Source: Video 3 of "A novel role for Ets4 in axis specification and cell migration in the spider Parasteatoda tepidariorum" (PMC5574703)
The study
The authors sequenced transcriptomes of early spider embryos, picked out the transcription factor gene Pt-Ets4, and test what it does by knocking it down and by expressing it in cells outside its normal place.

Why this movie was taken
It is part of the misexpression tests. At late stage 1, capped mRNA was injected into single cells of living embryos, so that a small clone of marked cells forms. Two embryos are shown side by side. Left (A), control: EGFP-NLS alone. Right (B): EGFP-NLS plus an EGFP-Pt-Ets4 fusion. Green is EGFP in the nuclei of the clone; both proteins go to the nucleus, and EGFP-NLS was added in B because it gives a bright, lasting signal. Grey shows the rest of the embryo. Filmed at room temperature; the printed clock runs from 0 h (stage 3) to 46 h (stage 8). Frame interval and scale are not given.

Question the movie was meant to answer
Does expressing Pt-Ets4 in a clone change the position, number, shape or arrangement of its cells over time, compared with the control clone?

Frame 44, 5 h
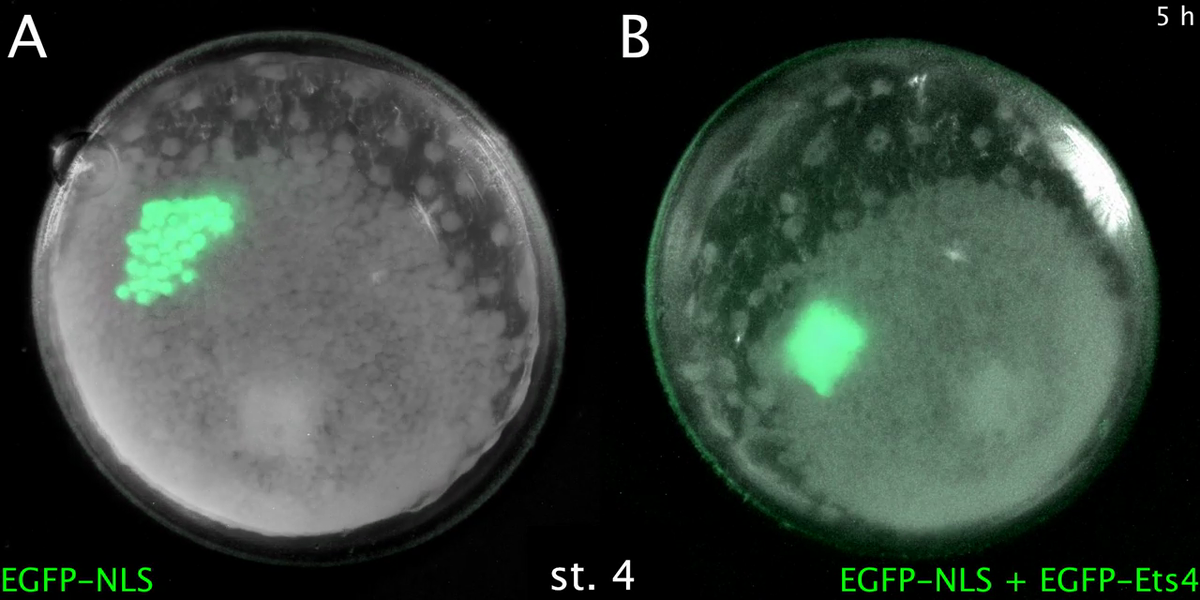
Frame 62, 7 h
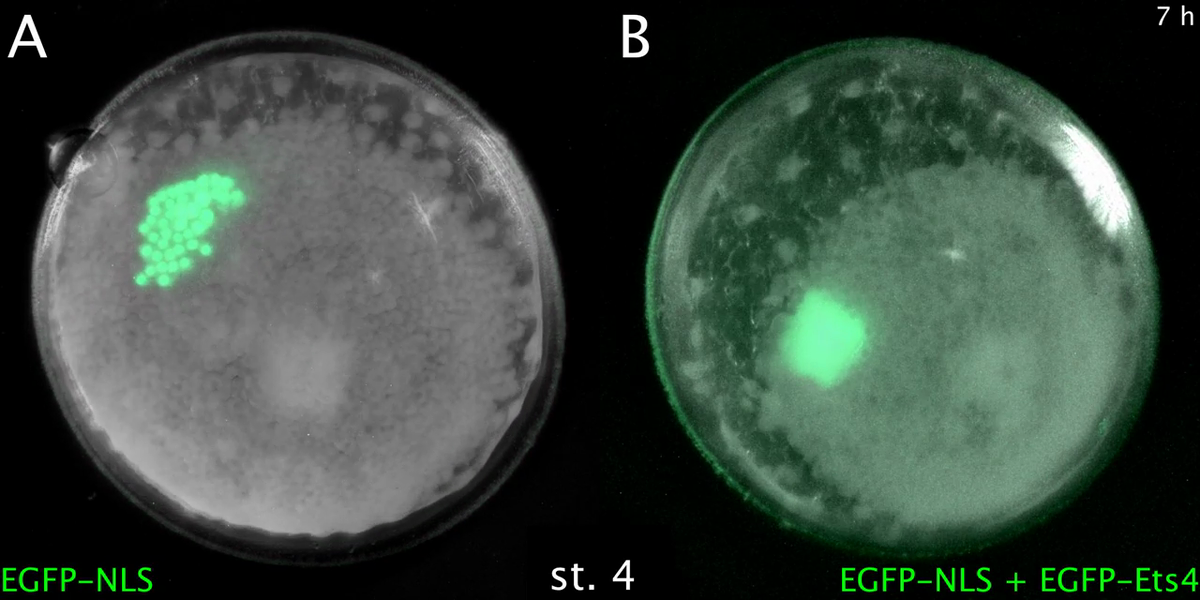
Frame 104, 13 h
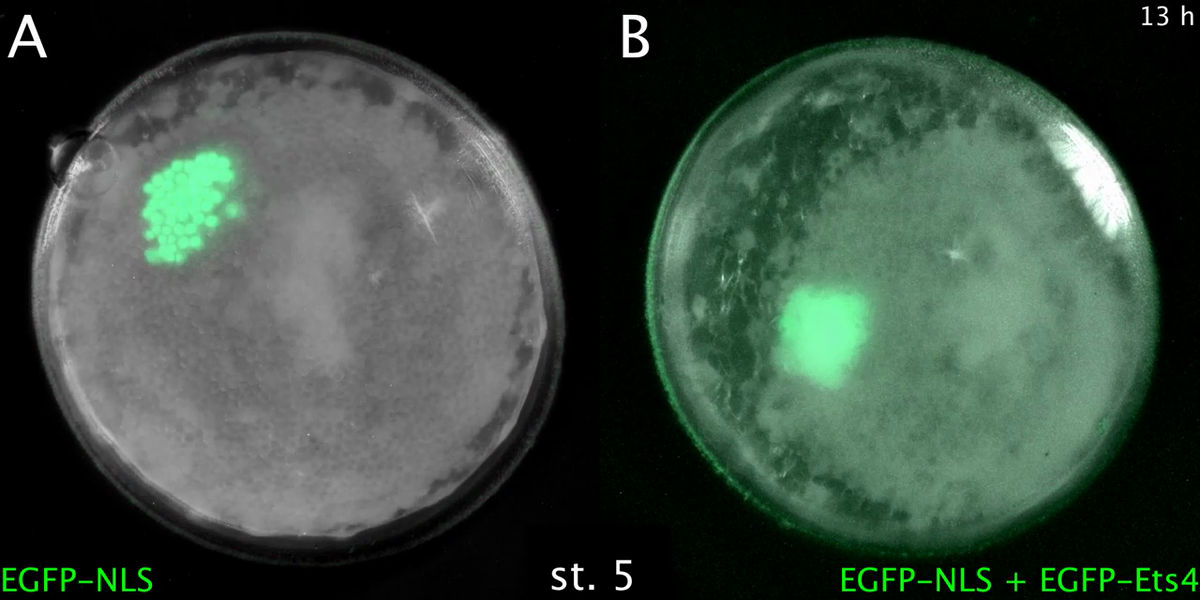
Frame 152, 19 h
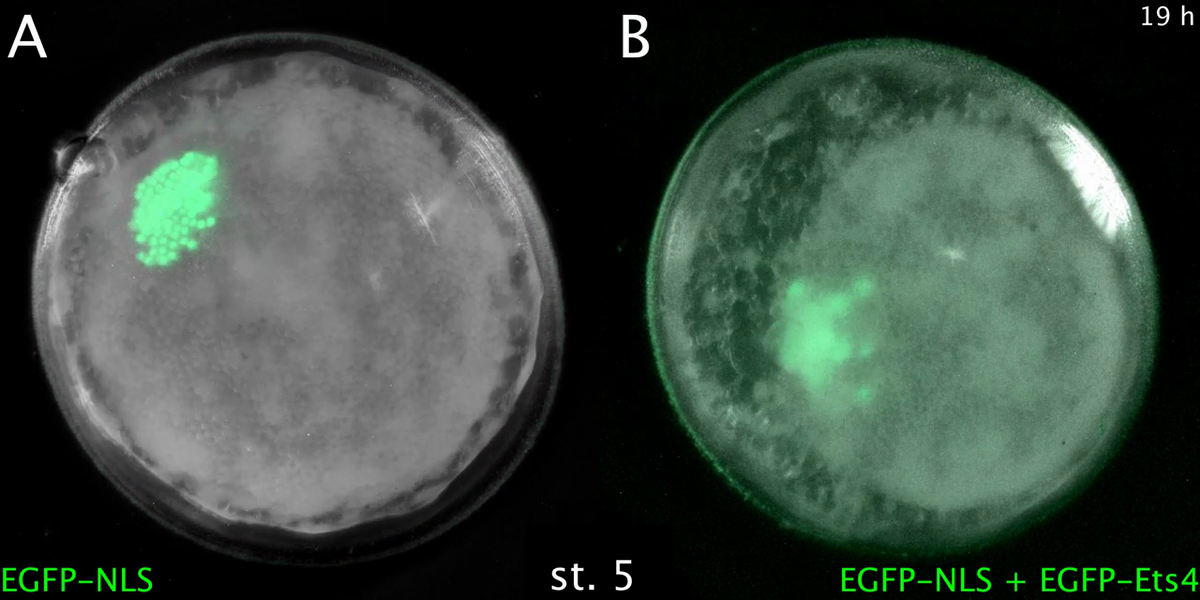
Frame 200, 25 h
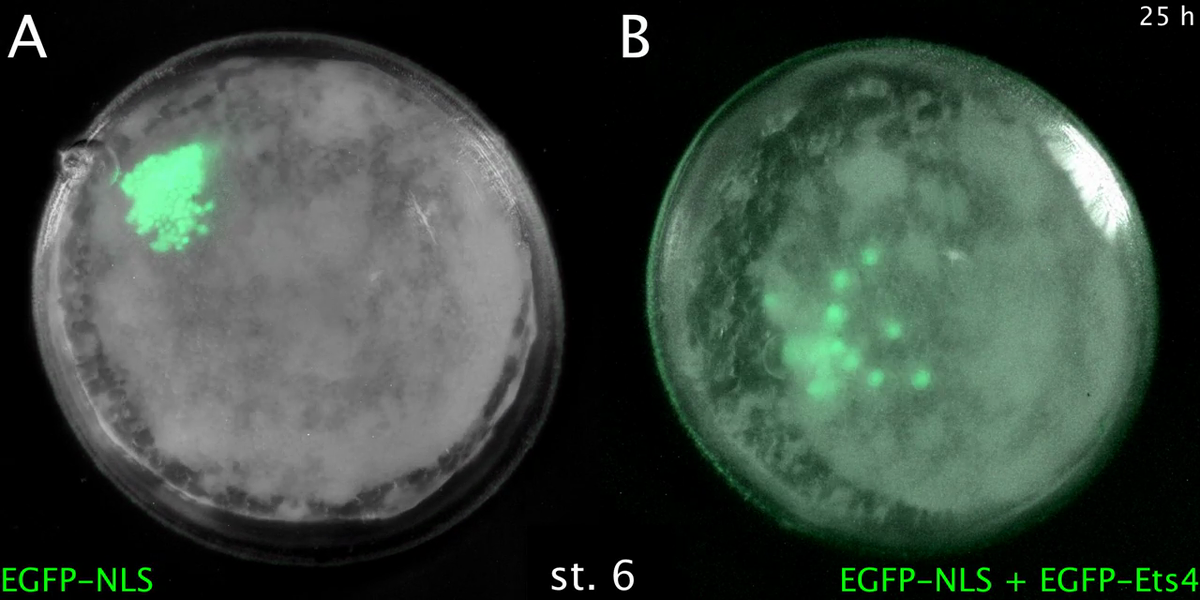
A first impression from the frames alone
Ectopic clone may copy the break-up of the central thickening and not the collective cumulus. Seen: at 7-9 h the Ets4 clone forms a compact, straight-edged mass about as wide as the endogenous thickening. From about 13 h the thickening splits: a rounded cumulus travels as one group while the remaining central part turns irregular, breaks up and fades. The Ets4 mass loosens over the same hours and its cells scatter individually in many directions. Inference: Ets4 cells may have adopted the behaviour of the non-cumulus internal cells, or lack the cue that holds a cumulus together. This would change the reading from 'ectopic cumulus' to 'ectopic internal mesenchyme'.

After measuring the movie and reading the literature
Forced Ets4 cells scatter singly, unlike a cumulus
Spider embryo cells forced to make the protein Ets4 sink inward as a clump and then wander off one by one (5 of 5 clones followed long enough), which the paper already reports and reads as mesoderm-like behaviour; whether they copy the cells a departing cumulus leaves behind remains untested.

In normal spider embryos a lump of cells gathers under the centre of the germ disc. From it a tight group, the cumulus, crawls to the edge and breaks the embryo's radial symmetry. Ets4 is made in that lump and then in the cumulus. The first reader asked whether cells forced to make Ets4 behave like the part of the lump left behind rather than like the cumulus.

The tests that would settle this cannot be run here: the scattering clones carry no fate marker and the remnant carries no label.

What can be seen holds up. From about 7 to 12 h the Ets4 clone is one compact mass 84-88 pixels across, against roughly 67-99 for the central thickenings of the two embryos. Its outline loosens from about 15 h, pieces separate from 17 h, and by 24 h there are six to nine patches. Spread grows from 30 to 44 pixels while the centre shifts about 20. Counting Video 4, five of five Ets4 clones scatter and none of five controls does, although controls later stretch into strips. In the control embryo the cumulus leaves as a rounded patch and the remaining centre fades to background by about 19 h.

Some measurements speak against a close match. In the Ets4 embryo the thickening had lost most contrast by about 13 h, before the clone separated, and the central contrast later partly recovered. Fading of an unlabelled pale patch is only indirect evidence of scattering. In the one Ets4 knockdown embryo shown, the central lump breaks up without Ets4, and later work finds Ets4 highly specific to the cumulus. That the clones copy the remnant is therefore unlikely, though not excluded.

The broad reading, internal mesenchyme rather than a second cumulus, is the authors' own. They write that clone cells lost contact and spread when the cumulus began to migrate, liken them to gastrulating cells, show hunchback and twist but no dpp at stage 4, and conclude the fate is mesoderm-like and not a functional cumulus. Because hunchback and twist are also genes of the normal thickening, a partial cumulus without its cohesion cue stays open: a stalled cumulus in the one ptc knockdown embryo stays compact for hours. That Ets4 is needed but not sufficient for cohesion is inference. Staining scattering clones at mid stage 5 for fascin, forkhead and twist would decide. What is left as new is a size and timing comparison in one Ets4 embryo, so interest is low.

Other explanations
Probabilities are not exclusive; 2 and 4 can hold together with the best explanation.
1. The clone adopts the specific fate of the non-cumulus central cells (first reader's idea), about 0.1. For: similar size, overlapping hours (1 embryo); twi cells lie scattered at the disc centre at late stage 5 to early stage 6. Against: the paper describes Ets4 as exclusive to the cumulus at stage 5; later twi at stage 7 is unaffected by Ets4 RNAi; the central thickening also breaks up when Ets4 is knocked down; in B the thickening lost most contrast by frame 108, the clone outline loosened from about frame 120 and separated at 138-150.
2. A partial cumulus lacking a cohesion cue, about 0.3. For: hb and twi shared with the thickening, dpp absent; in the one ptc RNAi embryo shown, the stalled thickening stays compact to about 23-25 h, so scattering is not the default of a stalled cumulus. Against: not tested for fascin or fkh.
3. Early version of normal cumulus dispersal at the rim, about 0.05. Known in other spiders; here the clone separates by frames 138-150, before the embryo's cumulus is clearly near the rim at 178-190.
4. A shared stage-5 onset of deep-cell movement with no shared identity, about 0.5.
5. Blur, saturation or tilt: below 0.05 for the scattering; moderate for 'straight edges' and for reading loss of grey contrast as scattering of remnant cells.

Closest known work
Nearest is PMC5574703 (source; opened): same scattering, same timing cue, same 'mesoderm-like, not a functional cumulus' reading. Left as new: only the rough size match and the timing against the remnant, in one Ets4 embryo.
PMC4618530 (opened): dye labelling in Latrodectus shows the first cells in form only the cumulus and later ones spread as mesendoderm; cumulus cells disperse at the edge. Other species, no Ets4.
PMC9535882 (opened): in P. tepidariorum distinguishes cumulus mesenchyme from central endoderm; Ets4 RNAi gives failed migration, disassembly and dispersal. No Ets4 clones in the passages read.
PMC9353575 (opened): Ets4 highly specific to cumulus mesenchyme; an Ets4-positive cell groups with endoderm. No Ets4 clones in the passages read.
PMC11083766 (opened): atlas; the passages read cite Ets4 for cumulus migration only.
PMC7128004 (tarantula): search results only, not opened.

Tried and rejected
Global green-minus-red threshold in panel B was contaminated by the green rim; replaced by a local mask. Automatic cumulus tracking locked onto the search border in A and a fixed glint in B; cumulus positions are by eye. Single-cell tracking of the remnant is impossible (unlabelled). Central contrast in A before frame 84 is biased because the thickening was still drifting into the fixed spot. Thickening timing in Video 4 with strong display gain showed only faint patches; not used. No statistical test of synchrony was attempted with one embryo.

